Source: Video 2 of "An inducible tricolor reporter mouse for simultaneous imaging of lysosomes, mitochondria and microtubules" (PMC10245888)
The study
The authors build a Cre-dependent mouse reporter that labels three subcellular structures in the same cell, and use it to examine different cell types in native tissue, mainly lung.

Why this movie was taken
It accompanies the description of individual Cap2 endothelial cells, large thin cells of the lung capillaries. Car4-CreER; ROSA-Kaleidoscope mice got a limiting tamoxifen dose (100 µg at P3) to label sporadic cells; lungs were harvested at P12. Green: EGFP-alpha-tubulin (microtubules, also used to approximate cell volume). Red: mitochondria-targeted mKate2. Blue: BFP-Lamp1 (lysosomes). Single panel: fluorescence and Imaris 3D surface rendering of a confocal stack. It appears to be an animated view of fixed tissue, not a time-lapse, so changes between frames reflect display, not cell behaviour. Scale bar 10 µm.

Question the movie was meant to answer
How are lysosomes, mitochondria and microtubules arranged in three dimensions within a Cap2 cell in native lung?

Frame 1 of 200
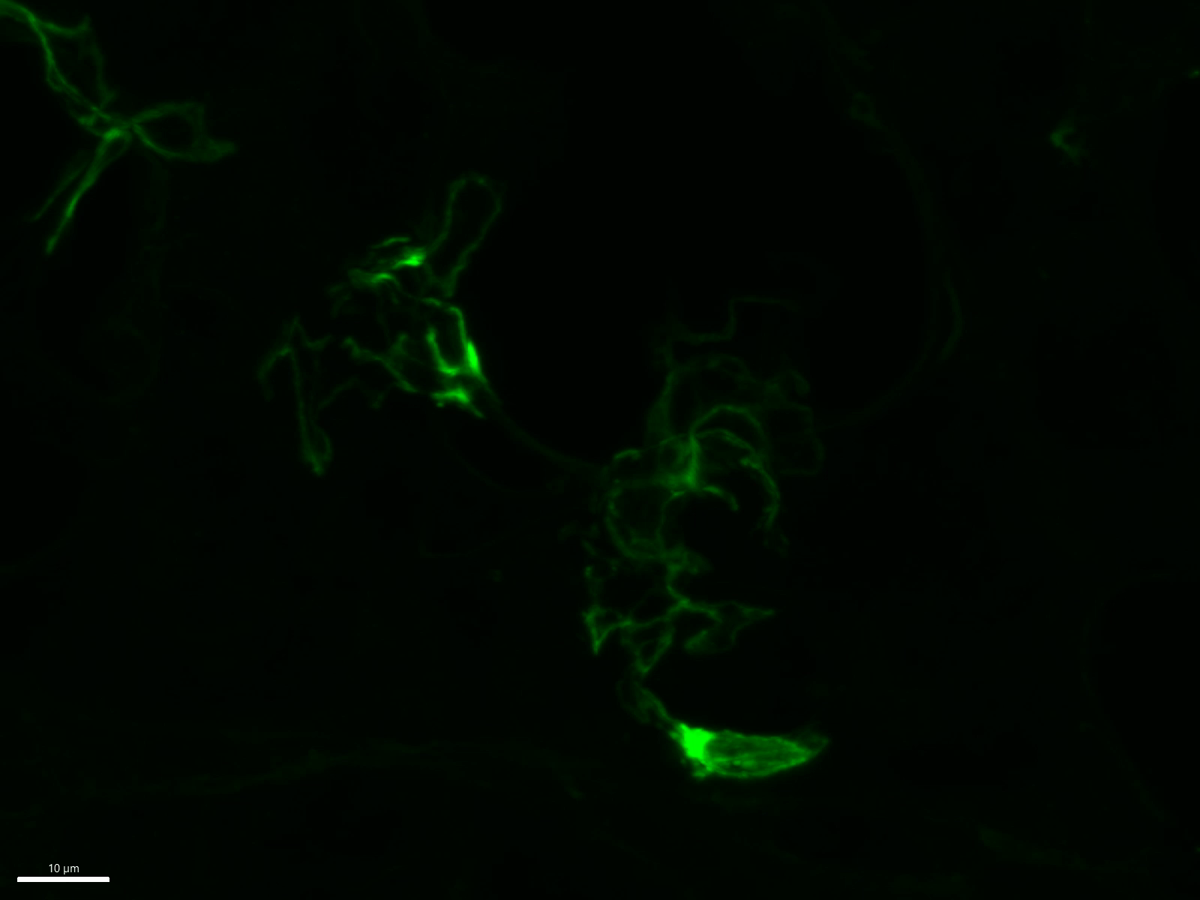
This is fixed mouse lung at P12, when alveoli are still being subdivided, and the labelled cell is probably a Cap2 endothelial cell (also called an aerocyte). From other work, Cap2 cells are large, Car4-positive capillary cells whose thin, perforated extensions lie close to AT1 epithelium and favour gas exchange. Such a cell must supply distant, very thin cytoplasm from one cell body. Microtubules are the likely tracks for this, carrying mitochondria and lysosomes outward. Sparse Cre recombination lets the reporter show all three in one cell, so the view can ask whether organelles reach the periphery or stay near the nucleus.

Here only EGFP-alpha-tubulin is evident. The cell concentrates tubulin in a spindle-shaped body about 16 µm long, probably the perinuclear region, with an intense focus at one end that could be a microtubule-organizing centre or simply thicker cytoplasm. From that end a narrow neck opens into a branching, looped network reaching tens of micrometres, its arms enclosing unlabelled gaps that fit the pores of a Cap2 net. A faint strand skirts a dark space, probably airspace, toward a second bright network; whether both belong to one cell is not yet clear. Mitochondria and lysosomes cannot be judged yet.

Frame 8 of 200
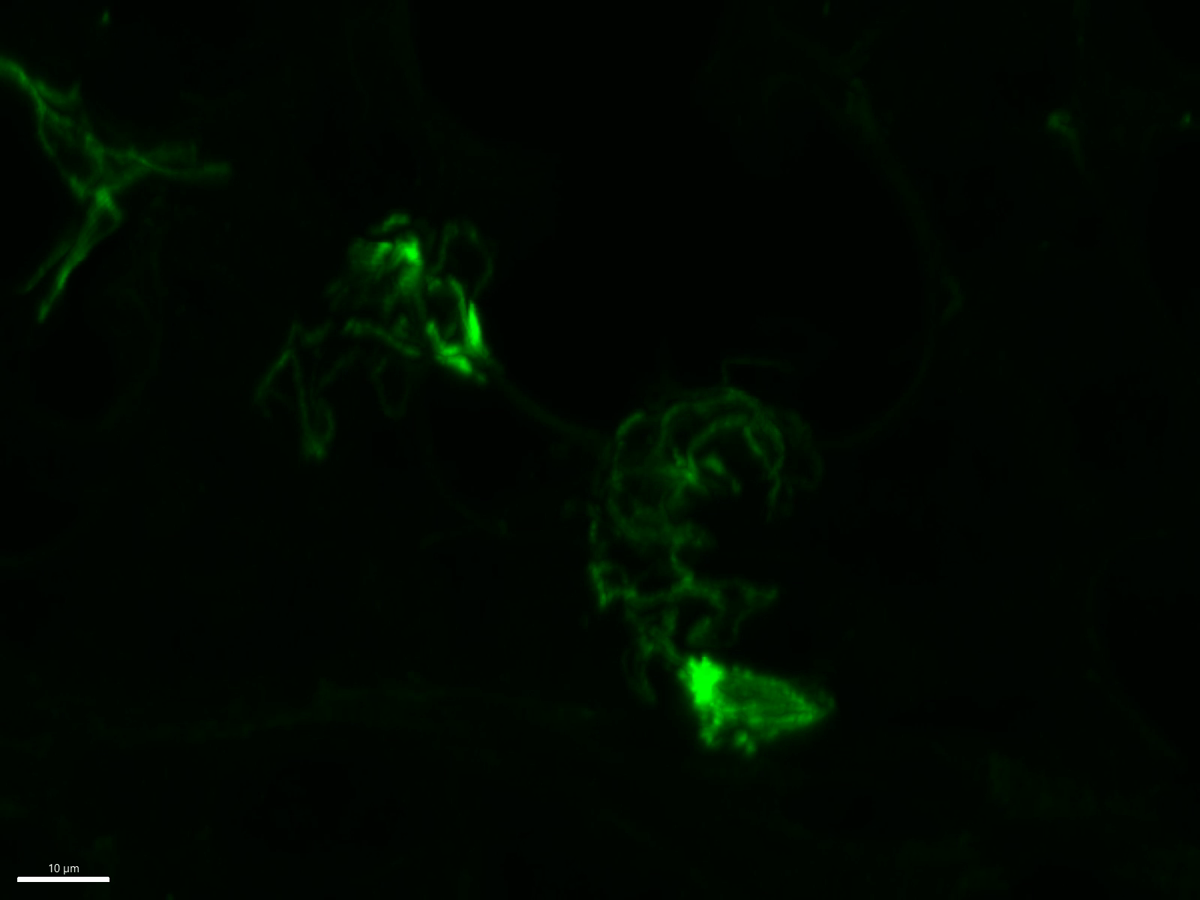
The fixed cell has not changed; the tilting view now reveals its depth. The tubulin-rich body is not the slim spindle I described: its apparent width grows by about two thirds, from about 6 to 10 µm, while its length barely changes. It is therefore probably a broad, flattened compartment first seen nearly edge-on, though axial blur exaggerates its depth. A flattened perinuclear region would suit an endothelial cell pressed into a capillary wall. The intense tubulin focus stays at the neck end, so microtubules are probably denser there, or the cytoplasm thicker, but a microtubule-organizing centre is still unproven.

The looped network draws closer to the body in projection, and its far arms form nested arcs around an unlabelled space. That suggests the cell's extensions curve through the tissue, probably following the alveolar wall, and do not lie in one plane. The faint strand to the second network persists, without settling whether they are one cell. Mitochondria and lysosomes are still not displayed.

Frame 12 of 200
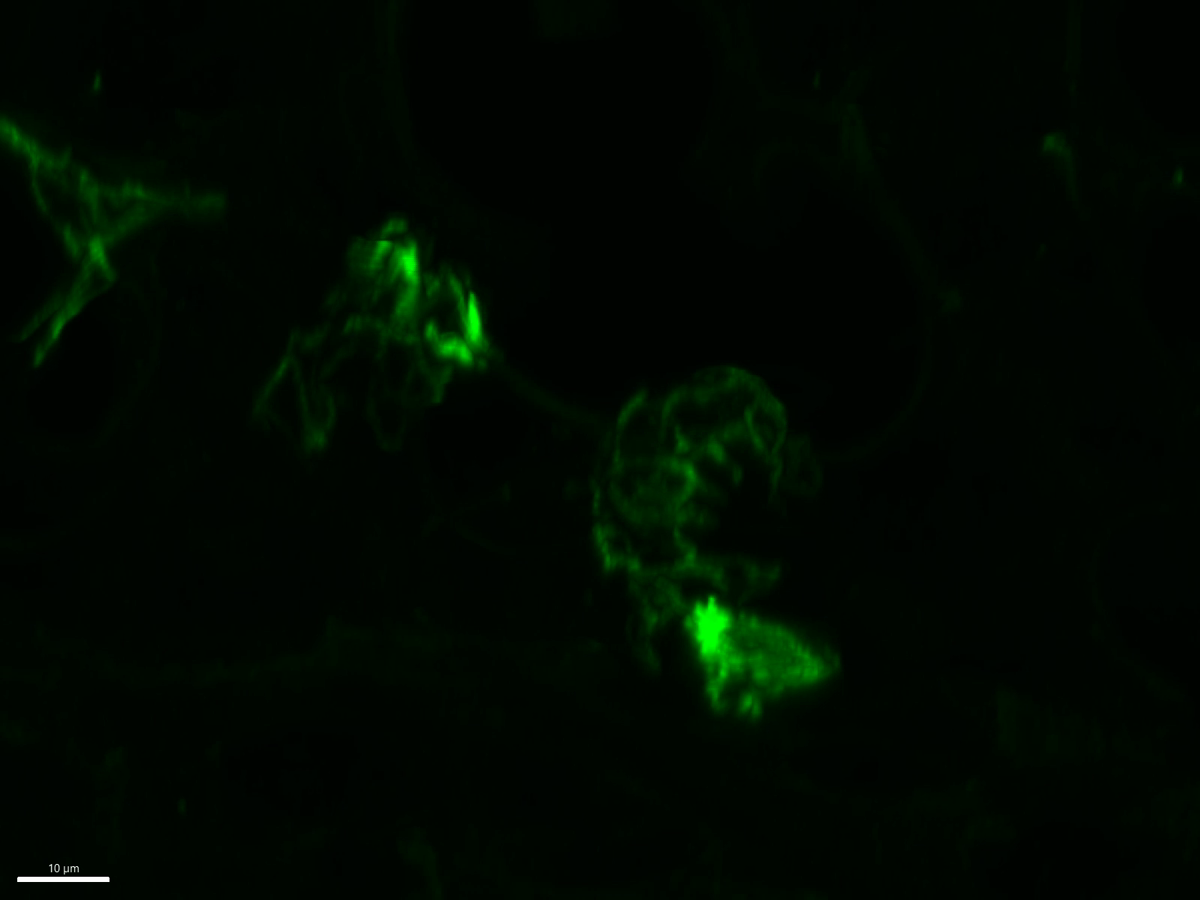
The fixed cell is unchanged, but further tilt shows its extensions to be a curved, perforated sheet. The tubulin strands now resolve into an outer and an inner edge joined by cross-links, with a roughly closed loop about 8 µm across midway along and an arch at the far end, together curling around an unlabelled space. Such gaps fit the web-like form reported for Cap2 cells, which in other work are large and touch the alveolar epithelium without intervening cells [PMC12487676]. Overlap of strands at different depths could also close some loops in projection.

The tubulin-rich body keeps its length of about 16 µm while broadening to around 11-12 µm, which strengthens the view that it is a broad compartment, though axial blur adds to this. Its tubulin focus stays at the end facing the net, so the dense region probably feeds the extensions with microtubules. Mitochondria and lysosomes remain undisplayed.

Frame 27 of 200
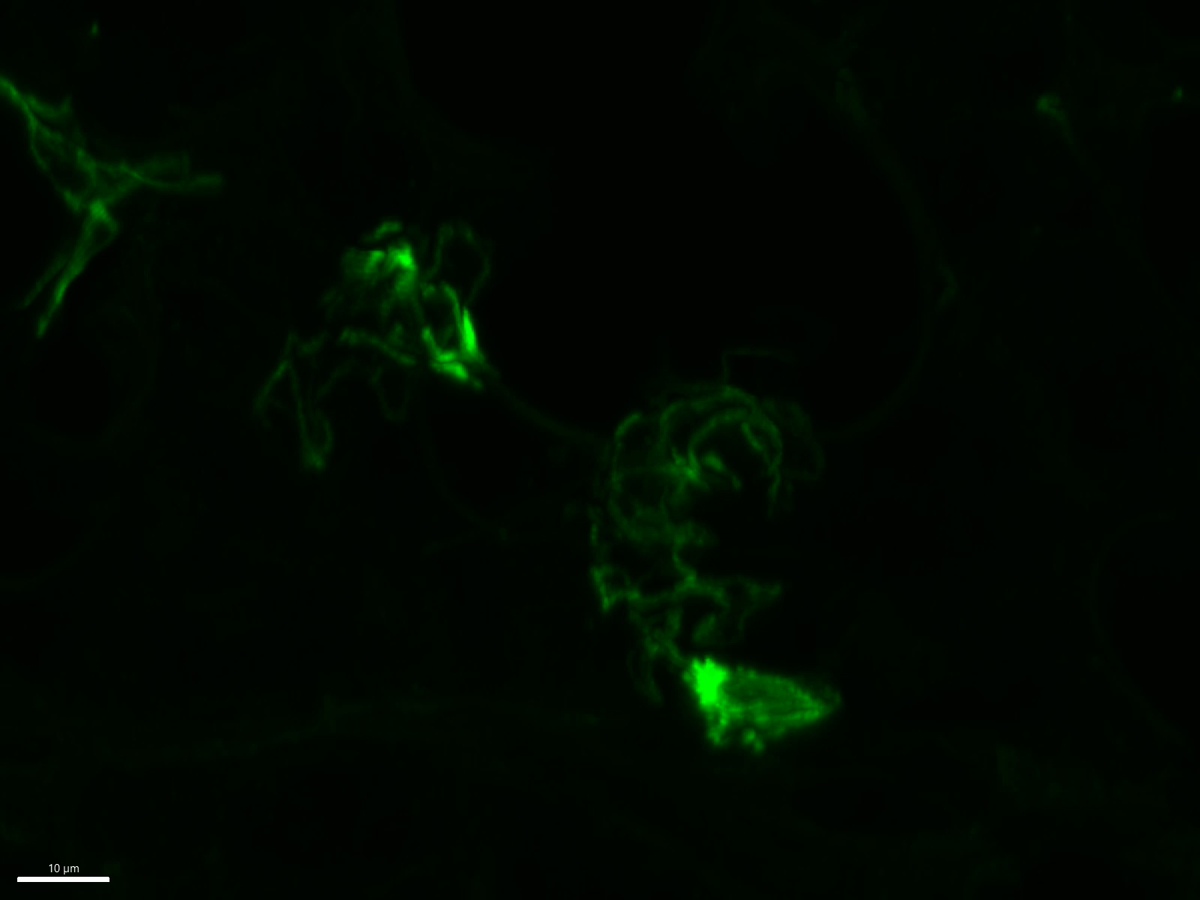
The fixed cell is unchanged; the view tilts slightly further, then swings back, so the tubulin-rich body narrows again to about 10 µm while staying about 16-17 µm long. A dimmer interior framed by a tubulin-rich rim now shows in it, as expected if microtubules surround a nucleus. Two small tubulin lobes edge the body on the side away from the net, probably folds or short processes lying at another depth.

As the body and net draw apart in projection, the net separates into slender, branching strands: nested arcs at the far end, cross-links midway, and a side branch near the neck. Such bundled tracks could carry organelles around pores, though no cargo is displayed. The round loop midway blurs along its lower edge but its outline can still be followed, so it could be a real pore, with overlapping strands thickening part of it. Only thin strands join body and net here, so their belonging to one cell is likely but unproven.

The faint strand toward the second network also lines up with a dim contour around the dark space, so it may be weakly fluorescent alveolar wall and is poor evidence that the two networks are one cell.

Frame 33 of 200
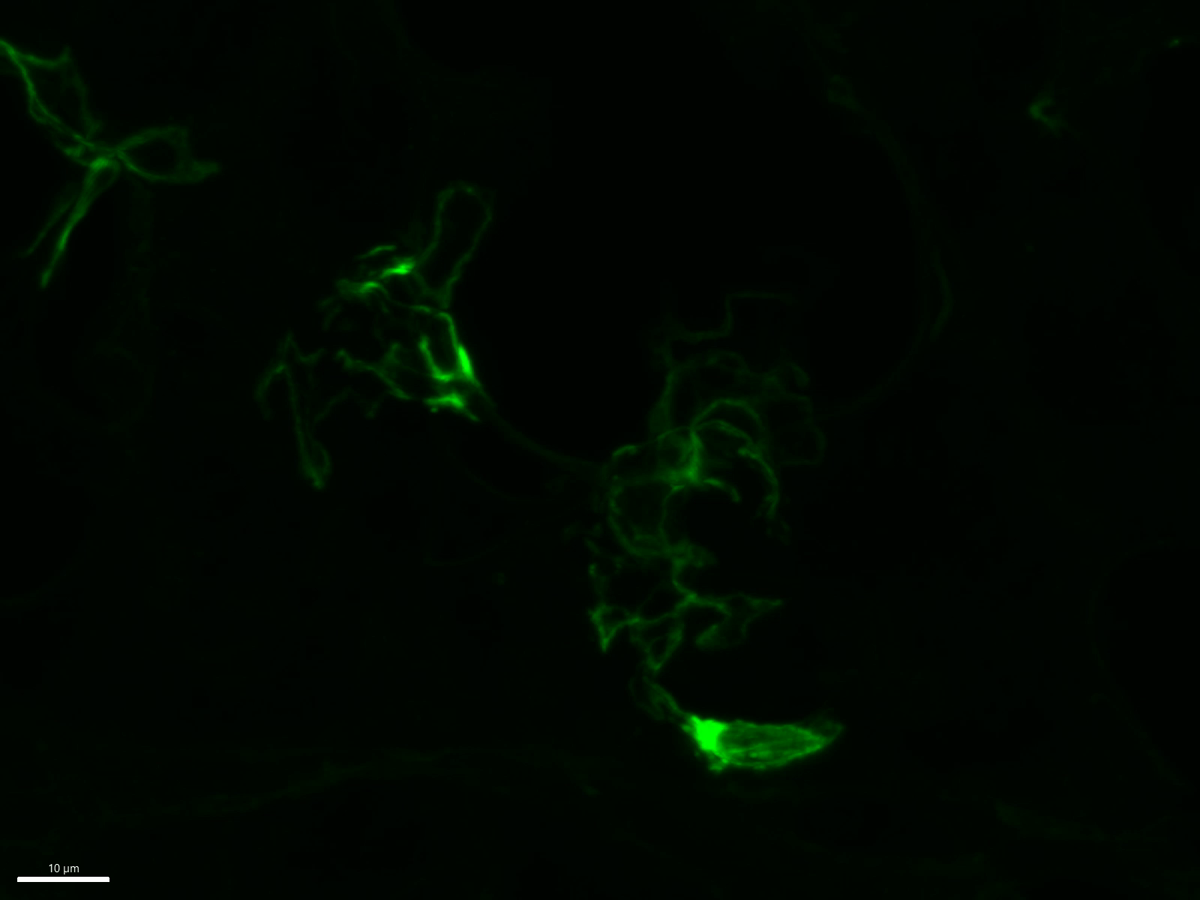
The fixed cell is unchanged, but as the view swings back its microtubules sharpen and its net unfolds to roughly 45 µm beyond the body. Closed meshes resolve near the neck, and the midway loop stands out as a rounded opening about 6 by 8 µm, so at least some of these openings are probably real pores. Fainter strands continue past the nested arcs, suggesting thinner microtubule bundles, or thinner cytoplasm, at the periphery. Hairpin-like strands in the neighbouring labelled network suggest that microtubules trace the margins of lobes or pores there too.

The body narrows to about 6 µm at a length of 17 µm, and strands run along it around a dimmer centre, which favours a microtubule cage around an elongated nucleus. Because strands sharpen as the body narrows, axial blur probably explains more of its earlier breadth than I allowed, so a broad, flattened compartment is less certain. A short paired strand now makes the body–net link more convincing. Mitochondria and lysosomes remain undisplayed.

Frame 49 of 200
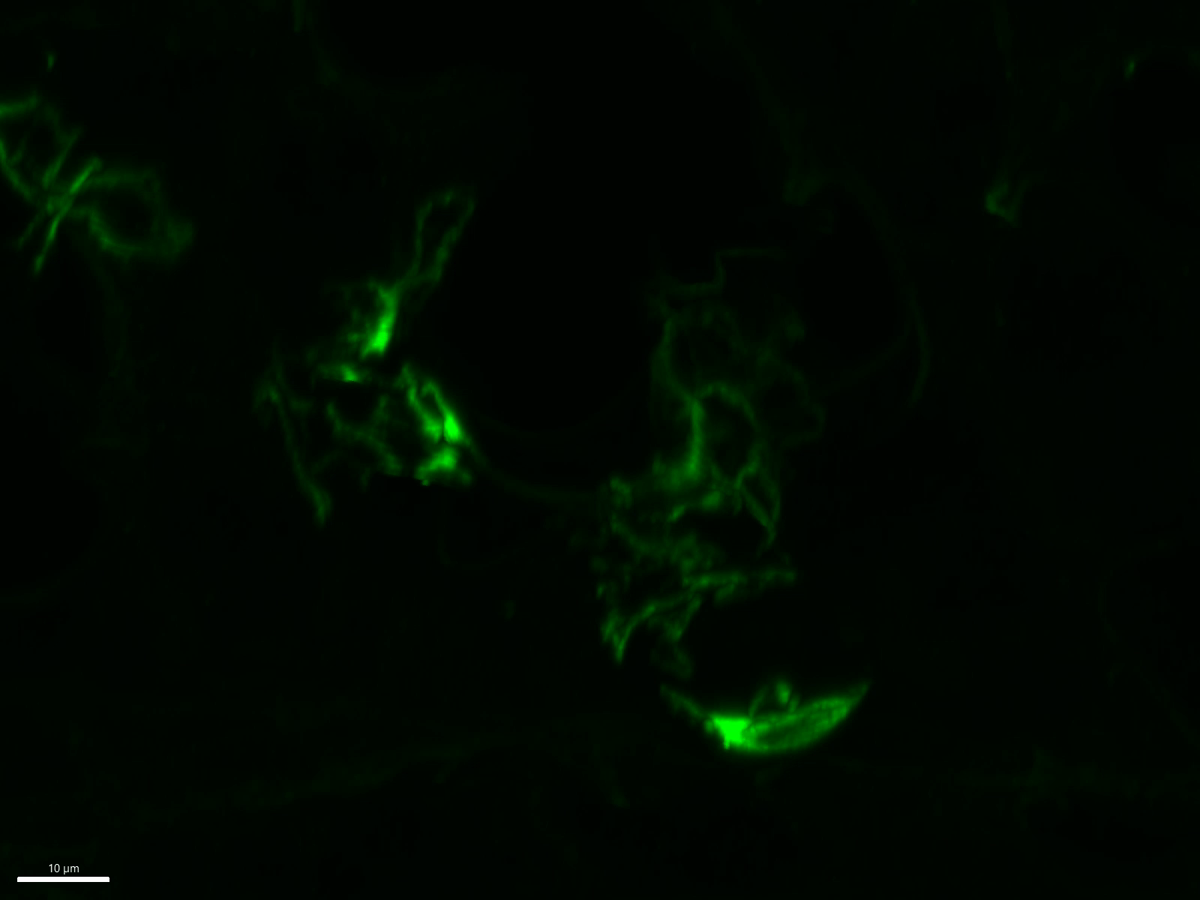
The fixed cell is unchanged, but tilting past the earlier view shows its body is curved. The tubulin-rich compartment becomes a tapered crescent, still about 17 µm long and 5 µm deep, with strands following its bend. Such a shell would suit endothelium wrapped along a capillary, although neither lumen nor nucleus is labelled. A small tubulin loop, about 5 µm wide at its base and 3-4 µm high, now stands out from the concave face. It crosses the body as the view turns and lines up with one of the lobes that edged the opposite side at frame 27, so it is probably a short process or fold carrying microtubules at a different depth from the main shell.

The net's regions respond differently. Meshes near the neck compress into nearly straight strands and the midway loop loses its outline, while the far arch opens into a larger cross-linked mesh. This supports a curved, perforated sheet whose parts face different ways.

The paired strand I took as strengthening the body-net link separates here, one strand tapering from the body and a faint loop hanging from the net, so continuity is again uncertain. Mitochondria and lysosomes remain undisplayed.

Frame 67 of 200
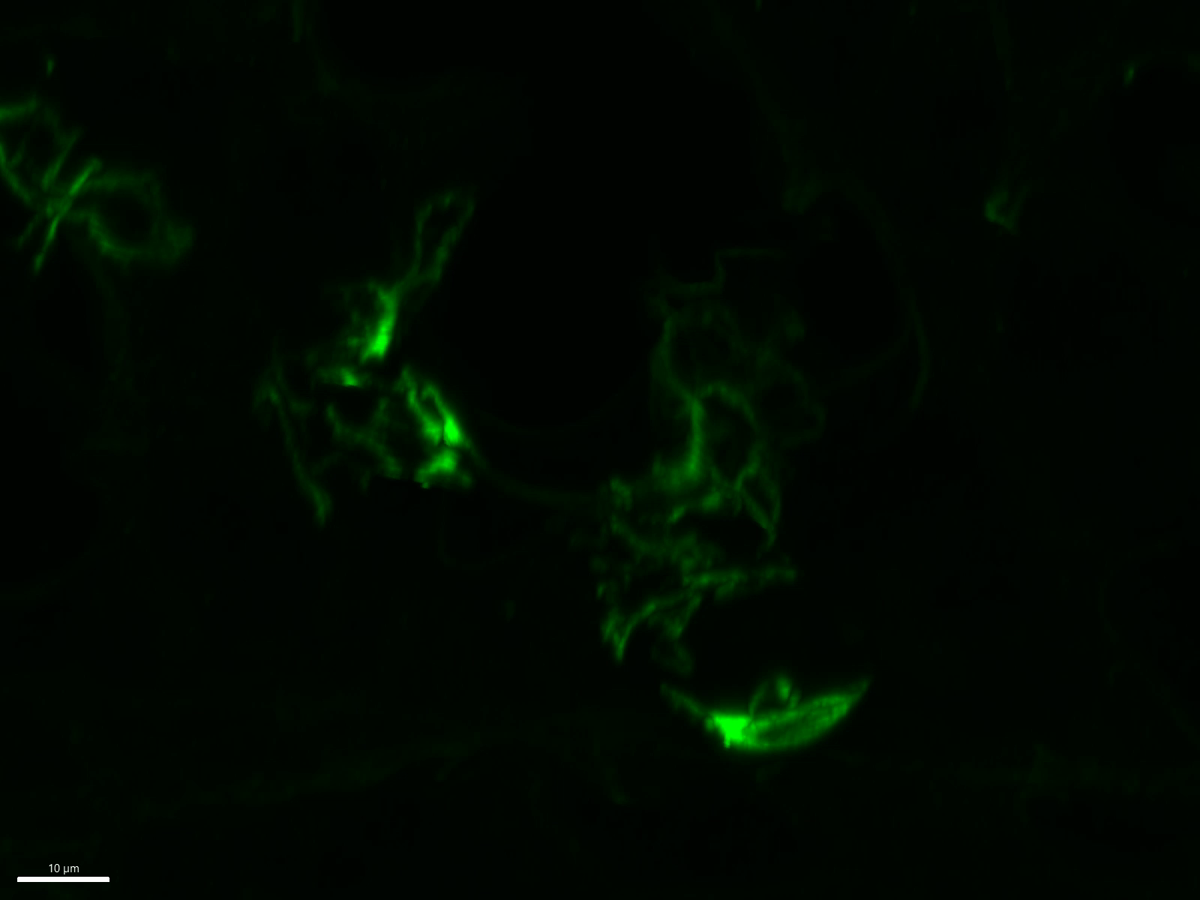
The fixed cell shows no visible change; the view tilts only slightly further and returns, so this interval adds little depth information. The tubulin-rich crescent, the compressed meshes near the neck and the cross-linked far mesh keep their form and relative positions. The small loop is the exception: it rises from about 3.5 to 4.5 µm above the concave face and settles back, as expected for a process lying at a different depth from the body.

The body and net also remain separate here: one strand still tapers from the body without visibly reaching the faint loop below the net. A very thin cytoplasmic bridge with few microtubules could fall below detection, so this gap does not show that they are different cells, but tubulin alone has not established continuity. Mitochondria and lysosomes are still not displayed, so whether they follow these microtubules into the net or stay near the body remains unanswered.

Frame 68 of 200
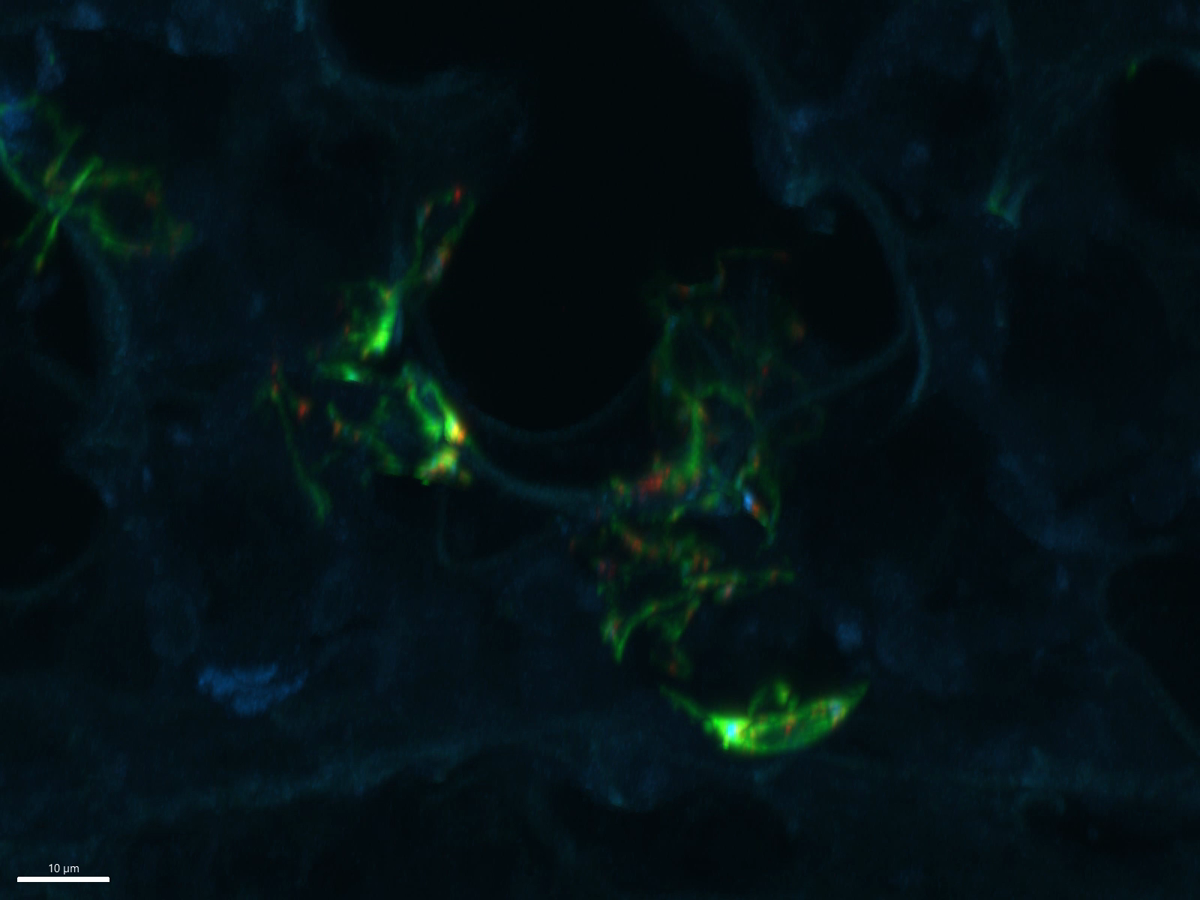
The fixed cell is unchanged; the mitochondrial and lysosomal reporters are now displayed, and both organelles reach far into the net. Mitochondria appear as short, scattered pieces along or beside tubulin strands, out to the far arch about 45 µm from the body, with a larger cluster midway. Microtubules probably carried them there, although fixed tissue cannot show transport. In intact rat arteries endothelial mitochondria are likewise mostly spherical or short rods spread through the cytoplasm, where they supply ATP for calcium signalling [PMC6341391]; a similar local role here is a guess.

Lysosomes look fewer. BFP-Lamp1 is brightest at the body's tubulin focus, near its opposite tip, and at a spot midway along the net; much dimmer spots also lie on the side branch, at a mesh corner near the neck and in the far arms, and could be small lysosomes or autofluorescent granules. In other cells lysosomes often gather around the microtubule-organizing centre, so that identity for the focus gains some support.

Mitochondrial signal in the faint loop between net and body modestly favours one cell. The arc joining the two networks shares the weak, broad signal of the surrounding alveolar walls and lacks obvious mitochondria, so it is probably autofluorescent wall, perhaps elastin. A crumpled patch lacking tubulin and mitochondria is probably autofluorescence too.

